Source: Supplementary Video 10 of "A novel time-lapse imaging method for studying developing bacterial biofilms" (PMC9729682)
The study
The authors build an Arduino-controlled setup inside an incubator. A robotic arm lifts the Petri dish lid for each photograph and then closes it again, so that Bacillus subtilis biofilms on agar can be filmed without condensation on the lid. They film five strains.

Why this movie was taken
It films one strain repeatedly under the same conditions. Strain 108 is an environmental isolate from topsoil. Each plate received a 5 µL drop of overnight culture on MSgg agar and was kept at 30 °C and about 85% humidity. Images are bright-field stereomicroscopy with reflected light from a ring of LEDs; there is no stain or fluorescent label, and the dish bottom is painted black. Focus was corrected by hand when needed. After a title card, replicate 1 is at the top, 2 at bottom left and 3 at bottom right. One photograph every 6 min for three days; the green clock gives days, hours and minutes after inoculation. Scale bar 1 cm.

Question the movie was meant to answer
How does the form of the biofilm change over three days, and how do the three replicates compare?

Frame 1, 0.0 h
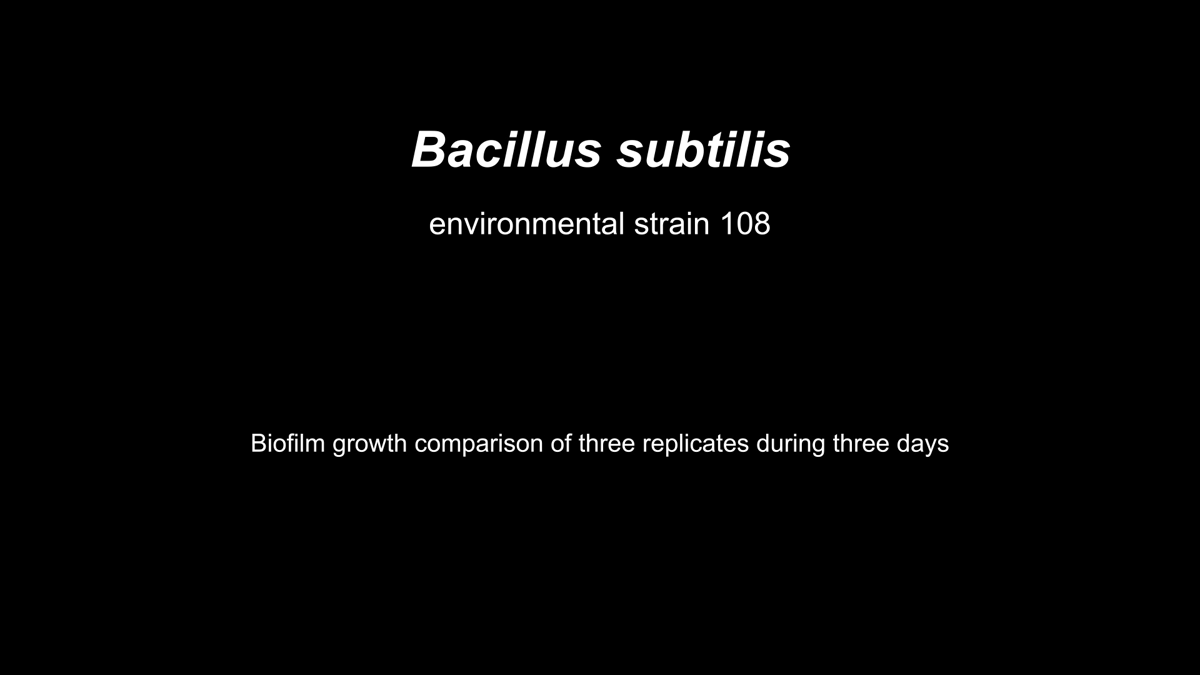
The system is a colony of *Bacillus subtilis* strain 108, a topsoil isolate, founded by a 5 µL drop of overnight culture on MSgg agar, a minimal glycerol-glutamate medium that promotes biofilm formation. In well-studied strains, falling SinR repression, driven by Spo0A and SinI, lets some cells stop making flagella and secrete matrix: EpsA-O exopolysaccharide and TasA fibres bind the cells together, and BslA coats the surface with a water-repellent film. Motile cells, matrix producers and, later, spores share one colony. Its edge expands on fresh nutrients, while growth confined by a stiff matrix, together with local cell death, buckles the sheet into wrinkles. Whether this wild isolate follows that programme is not yet known from this movie.

Three drops, grown alike at 30 °C in humid air, will test how reproducible its form is. Without a label, reflected light reports thickness, surface relief and wetness, but not gene expression or cell type.

This frame is only the title card, so it shows no cells or agar and says nothing about the colonies' state. At inoculation, the cells would probably be leaving stationary phase and adapting to the new medium, too sparse to form a thick film.

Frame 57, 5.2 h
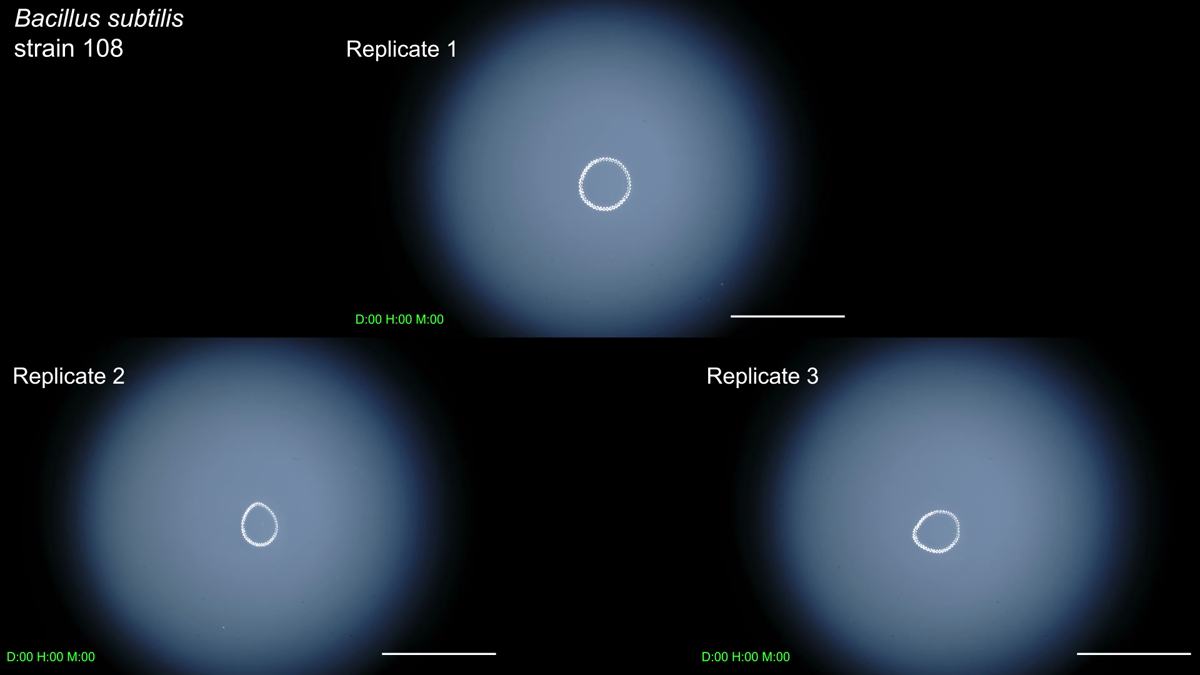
The three populations are only now being founded: the clock on each plate still reads zero, so no growth has elapsed, and the cells are still suspended in a liquid drop on the agar. The beaded ring on each plate is probably the LED ring mirrored by the drop's curved wet surface, not a rim of bacteria or matrix. Inside it, the drop looks like the bare agar around it, apart from a faint speck or two in replicates 2 and 3 that may be clumped cells or residue. This supports the earlier expectation that most of the inoculum is too sparse to scatter much light.

The drops did not settle identically: the reflection is roundest and widest in replicate 1, narrower and egg-shaped in replicate 2, and slightly pointed in replicate 3. Small differences in wetting or pipetting probably explain this and may give each colony a different founding outline. As the agar absorbs the liquid, the cells should be left on its surface, often densest at the drop's edge in other drying suspensions, where they can begin dividing.

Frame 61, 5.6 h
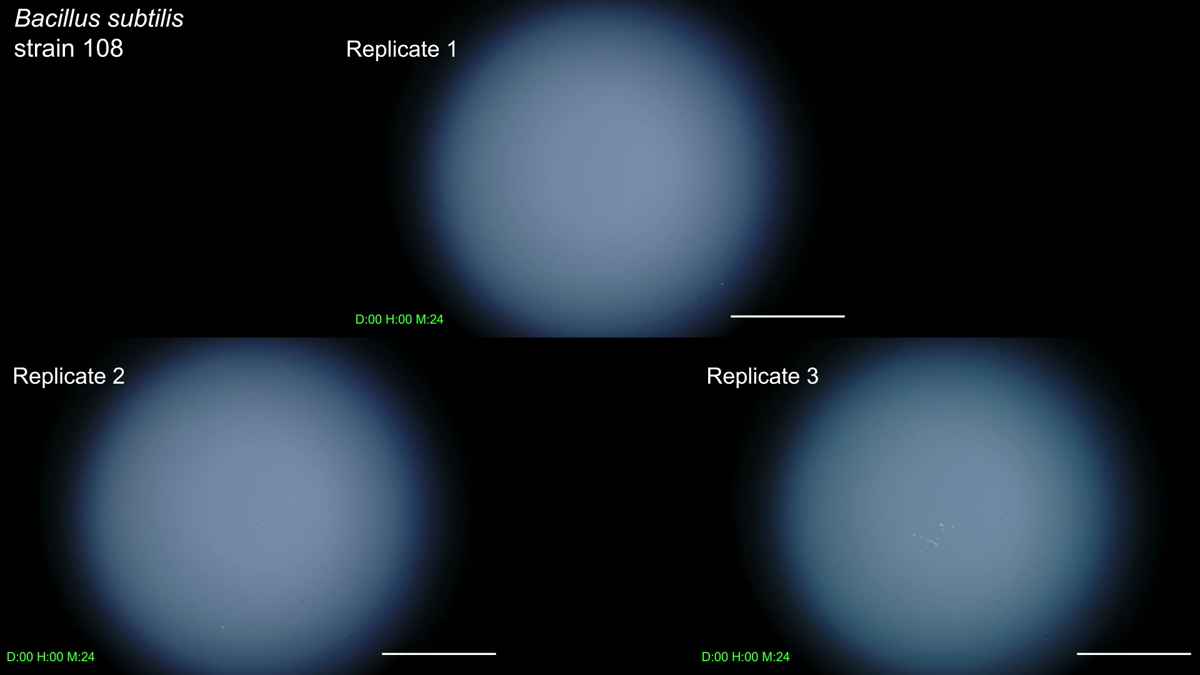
The founding cells pass from a liquid drop onto the agar surface as the gel soaks up the water and some evaporates. By 24 min all three ring reflections are gone, so no domed liquid surface remains. Replicates 1 and 3 had already lost theirs by 12 min, while replicate 2 still carried a wider, broken arc. A flattening drop would enlarge its mirror image in this way, which supports reading the ring as the LEDs. The widened arc, about 4.6 by 5.2 mm, keeps the egg shape of the first reflection. The reflection therefore probably follows the outline of the wetted patch, where the colony will be founded, even though its size depends on the drop's curvature.

The deposited cells are still too sparse to tell from bare agar. As its liquid disappears, replicate 3 uncovers a scatter of bright specks and a short streak, unchanged from 12 to 24 min, while replicate 2 shows only one faint speck. They could be cell clumps, tiny bubbles or residue. They appeared too fast to be growth, as 24 min allows about one division at best. The cells are probably still adapting to MSgg; the hue shift in replicate 3 is probably a camera effect.

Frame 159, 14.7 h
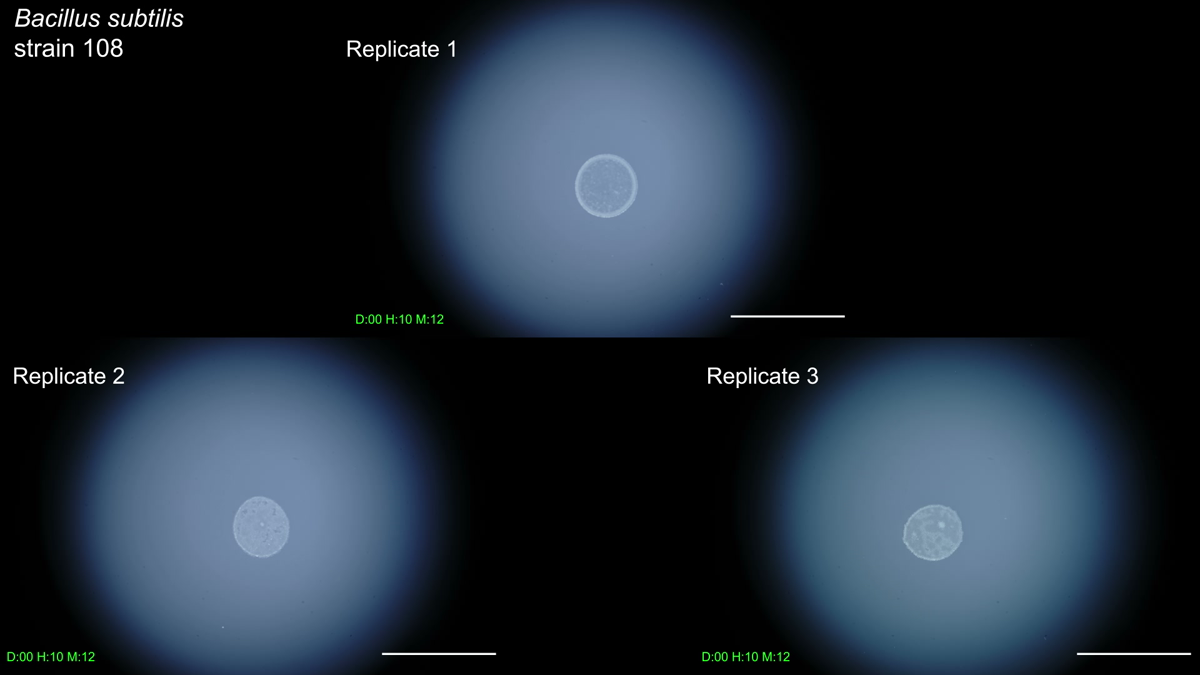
The founding cells have come out of lag and multiplied into visible films, mostly by filling the drop's footprint rather than spreading. By the 10 h 12 min clock, the colonies are about 5 to 5.6 mm wide and repeat the outlines of the first reflections: round, egg-shaped and slightly pointed.

Replicate 1 shows its edge first: a thin rim becomes visible near 4 h and thickens in place, as expected if evaporation carried cells to the drop's pinned edge. Such a coffee ring, later filled by growth inside it, is described for strain NCIB 3610 (PMC9486643). Its interior does not fill inward from this rim; from about 9 h many small spots brighten across the whole disc at once, so sparse founders there probably each start a microcolony. Replicates 2 and 3 instead develop interior patches alongside fainter rims, then merge them between about 8.5 and 10 h; replicate 3 remains the most mottled. Specks uncovered in replicate 2 by 36 min, like those in replicate 3, sit where early patches grow, favouring clumped inoculum as seeds.

Deposition thus probably sets this early pattern. No wrinkles appear, and matrix production cannot be judged yet.

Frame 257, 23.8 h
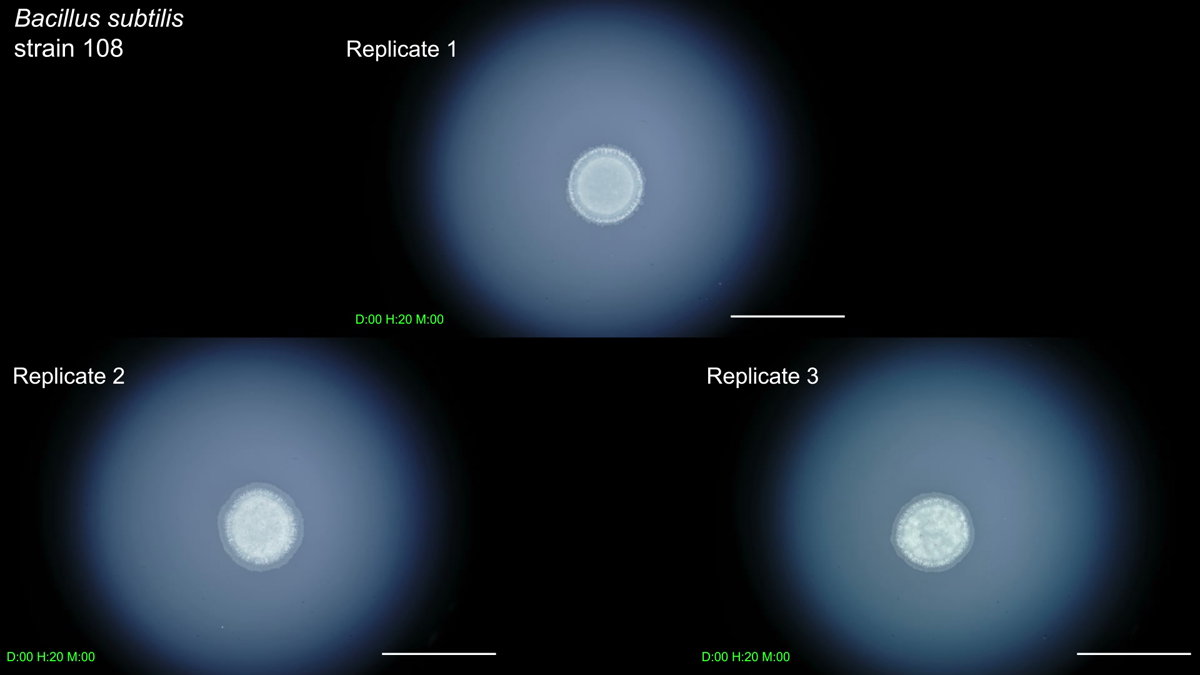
The colonies are now doing two things at once: thickening over the old footprint and spreading beyond it as a thin sheet. By the 20 h clock they measure about 6.9, 7.6 and 7.2 mm (replicates 1 to 3), so the edge has advanced roughly 0.07 mm/h in replicate 1 and 0.11 to 0.12 mm/h in the others. Division at the rim probably drives this, as in strain NCIB 3610 (PMC9486643), and surfactin and exopolysaccharide may ease the spreading (PMC5374384).

The interior turned opaque in patches. Replicate 3's brightened first, from about 11 h, over the specks of its first half hour; replicate 2 followed near 13 h and filled in by about 17 h, while replicate 1 brightened evenly and remains less opaque. Cell layering, matrix and a rough, drier BslA-coated surface could each raise scattering, so matrix onset is likely but unproven.

All three first carry a translucent margin of younger growth, 0.6 to 0.9 mm wide at 18 h. In replicate 1 a ring of fine radial spikes, perhaps early folds or finger-like outgrowths, then brightens near its outer edge, separate from the inner disc. In replicates 2 and 3 the dense centre instead extends outward into the margin. Founding differences thus persist in texture, while all three expand.

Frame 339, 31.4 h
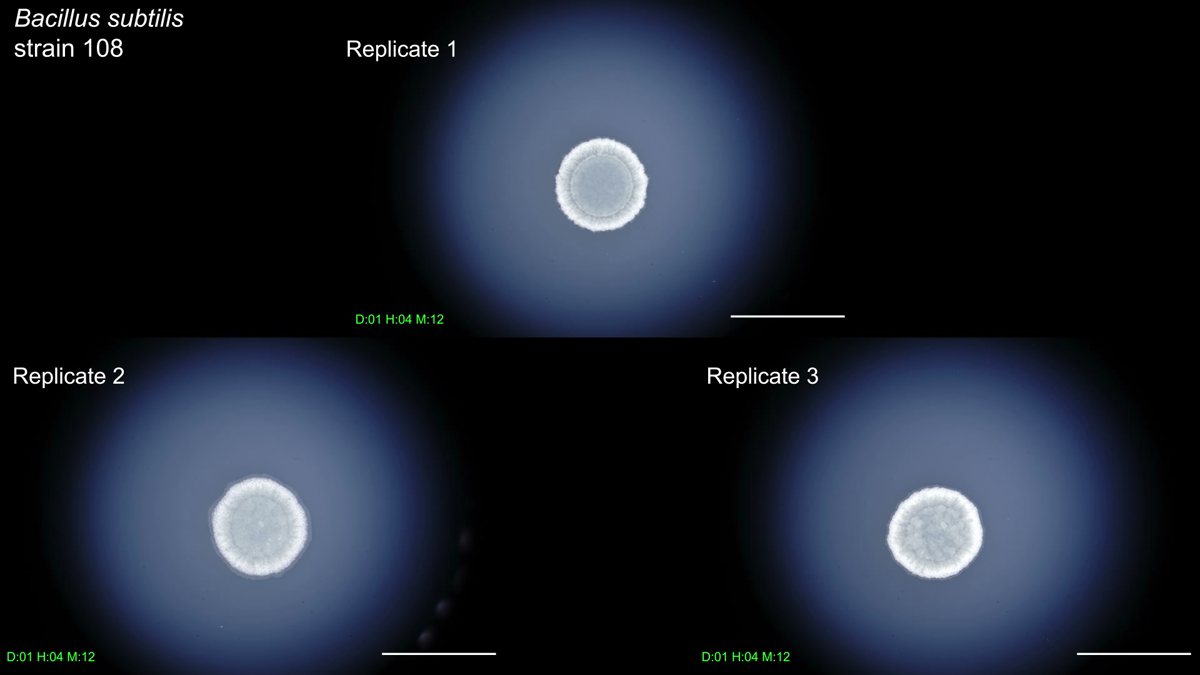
All three colonies are converging on one architecture: a dense, strongly scattering growth ring around a duller founding disc. By the 28 h 12 min clock they measure about 8.1, 9.0 and 8.4 mm (replicates 1 to 3), so each edge advances at roughly 0.08 mm/h.

Replicate 1 leads: its separate spikes thicken and merge from about 22 h into a continuous, finely fluted band with a scalloped front, favouring outgrowing fingers over isolated folds. The ring outshines the founding disc from about 21 h in replicate 1, 22 h in replicate 3 and 24 h in replicate 2. In replicates 2 and 3 the dense front advances faster than the colony edge, at roughly 0.12 to 0.14 mm/h, and so overtakes their translucent margins; replicate 2 keeps a strip about 0.3 mm wide, replicate 3 only a trace.

The thin margin thus thickens behind the edge as well as growing outward. Cells there reach fresh nutrients, so they probably layer fastest and may now build the matrix-rich, rough, dry surface seen in other strains. The centre, probably more depleted, no longer dominates scattering, although some of its dimming may come from camera exposure. Replicate 1's old drop edge and replicate 3's mottling persist inside, while large wrinkles are still absent.

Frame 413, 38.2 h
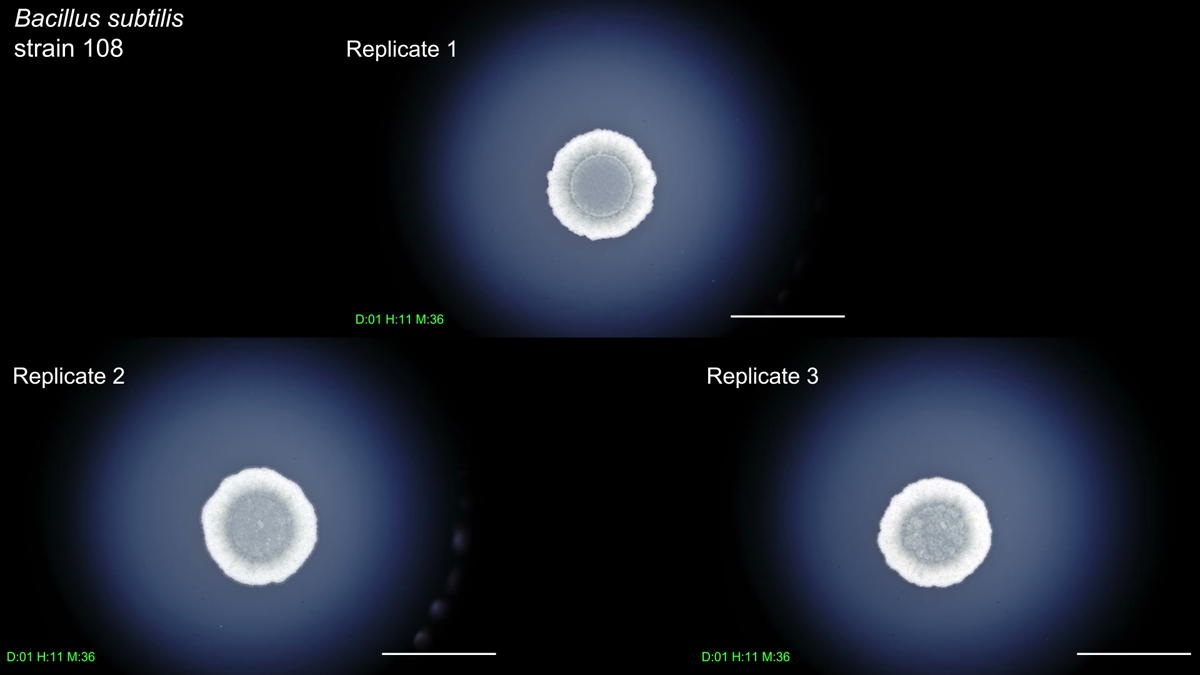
All three colonies now grow almost entirely by adding dense biofilm outside a founding disc that has hardly enlarged. By the 35 h 36 min clock they measure about 9.6, 10.2 and 9.9 mm (replicates 1 to 3), while each duller disc stays near the drop's original 5 to 6 mm. The edges advance at about 0.1 mm/h, slightly faster than before, so peripheral cells show no sign of running short of nutrients.

In replicate 2, the translucent margin keeps narrowing as the dense ring catches up, and little is left by 33 to 34 h, when the front carries broad, shallow lobes. All three fronts are now uneven, probably because parts that get slightly ahead reach fresher medium, or because founder lineages differ in growth.

The discs look duller against the rings, consistent with slower growth or a wetter, less scattering surface, though the agar dims too, suggesting an exposure change. Replicate 1's drop-edge line and replicate 3's mottling persist, so the founding pattern has not been stirred, but fine mounds begin to show between replicate 3's mottles. Large wrinkles remain absent.

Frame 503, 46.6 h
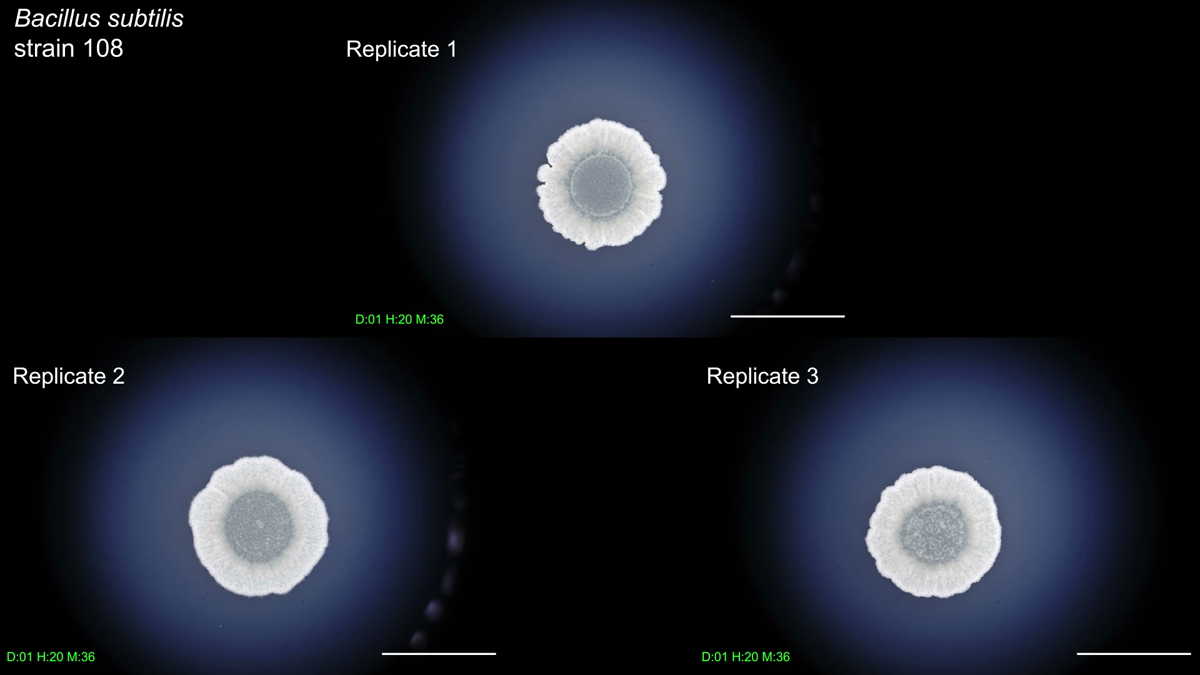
All three colonies keep growing outward, at about 0.09 mm/h in replicate 1 and 0.10 to 0.11 mm/h in the others, while their fronts divide into lobes. By the 44 h 36 min clock they measure about 11.4, 12.1 and 11.7 mm (replicates 1 to 3), with little slowing, so edge cells still seem well supplied.

Replicate 1's scalloped front develops narrow clefts, deepest on one flank and clear from about 39 to 42 h, because the edge there lags while lobes on both sides advance. Neighbouring lobes probably deplete nutrients between them, reinforcing small early differences; nutrient-limited growth is known to make *B. subtilis* colonies uneven (PMC5902472). Replicate 2 stays broadly lobed, and replicate 3 finely scalloped.

Radial lines now cross the rings, including one in replicate 2 from about 41.5 h. These could be seams between lobes, borders between founder lineages or shallow folds; lower exposure may also help reveal them. The rings look duller inside a narrow, brighter margin, perhaps because older biofilm is wetter or less active. The founding discs, near 6 mm wide, are still changing inside: replicate 3's develops short winding ridges and replicate 2's many fine mounds, while replicate 1's is only beginning to roughen. Large wrinkles remain absent.

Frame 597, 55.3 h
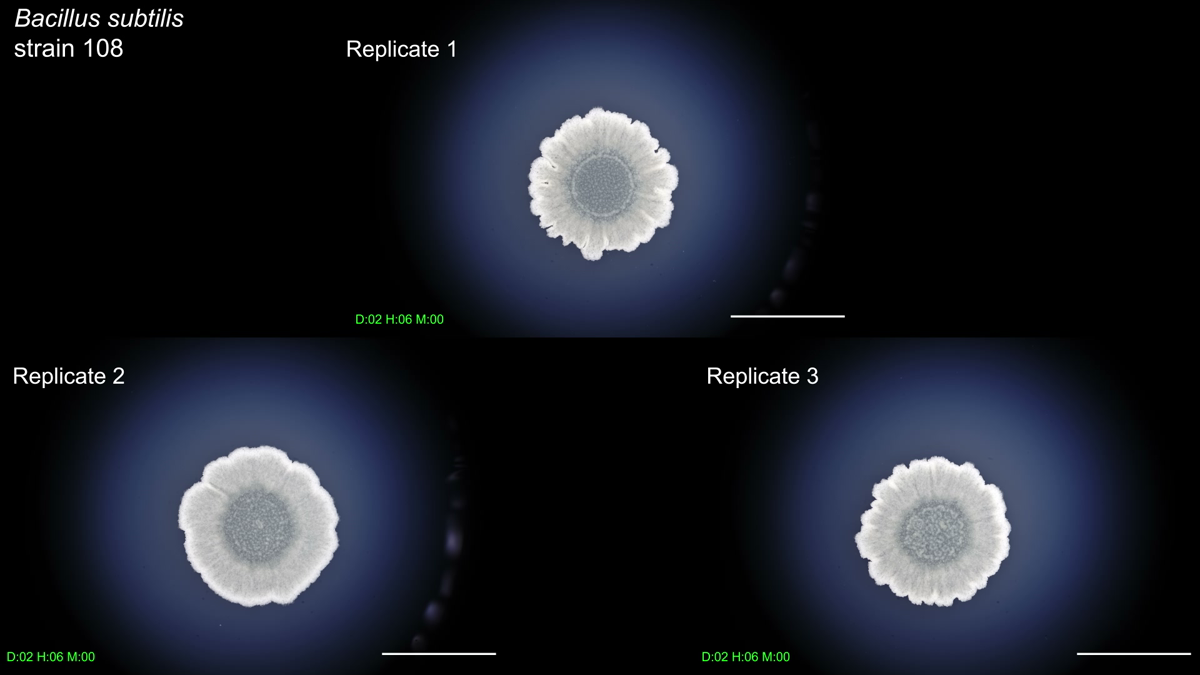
Growth continues at the edge, and the lobes are now shaping the biofilm behind them. By the 54 h clock the colonies measure about 13.2, 14.0 and 13.5 mm (replicates 1 to 3), an advance of roughly 0.09 mm/h. That is a little below the earlier rate in replicates 2 and 3, so supply at the edge may be starting to tighten, although deepening clefts add to the drop.

In replicate 2, the radial line sharpens and ends at a deepening notch between two lobes. This favours a seam left where adjoining lobes meet, though it may also be folding as they press together. In replicate 1, lobes meet across one cleft by about 48 h, trapping a small dark gap, probably uncovered agar, and close most of a second, leaving a seam. Neighbouring lobes can therefore join even though growth lags in the cleft. Replicate 3's clefts deepen too.

The drop outline still marks each centre, but the dull area reaches about 6.5 mm. Replicate 1's once even disc becomes covered in small mounds, and the relief in replicates 2 and 3 stands out more. Matrix, clustered spores, fine buckling or pits pressed into the agar, known beneath the founding spot in NCIB 3610 (PMC9486643), could cause this, so the centre is still maturing. Large wrinkles remain absent.

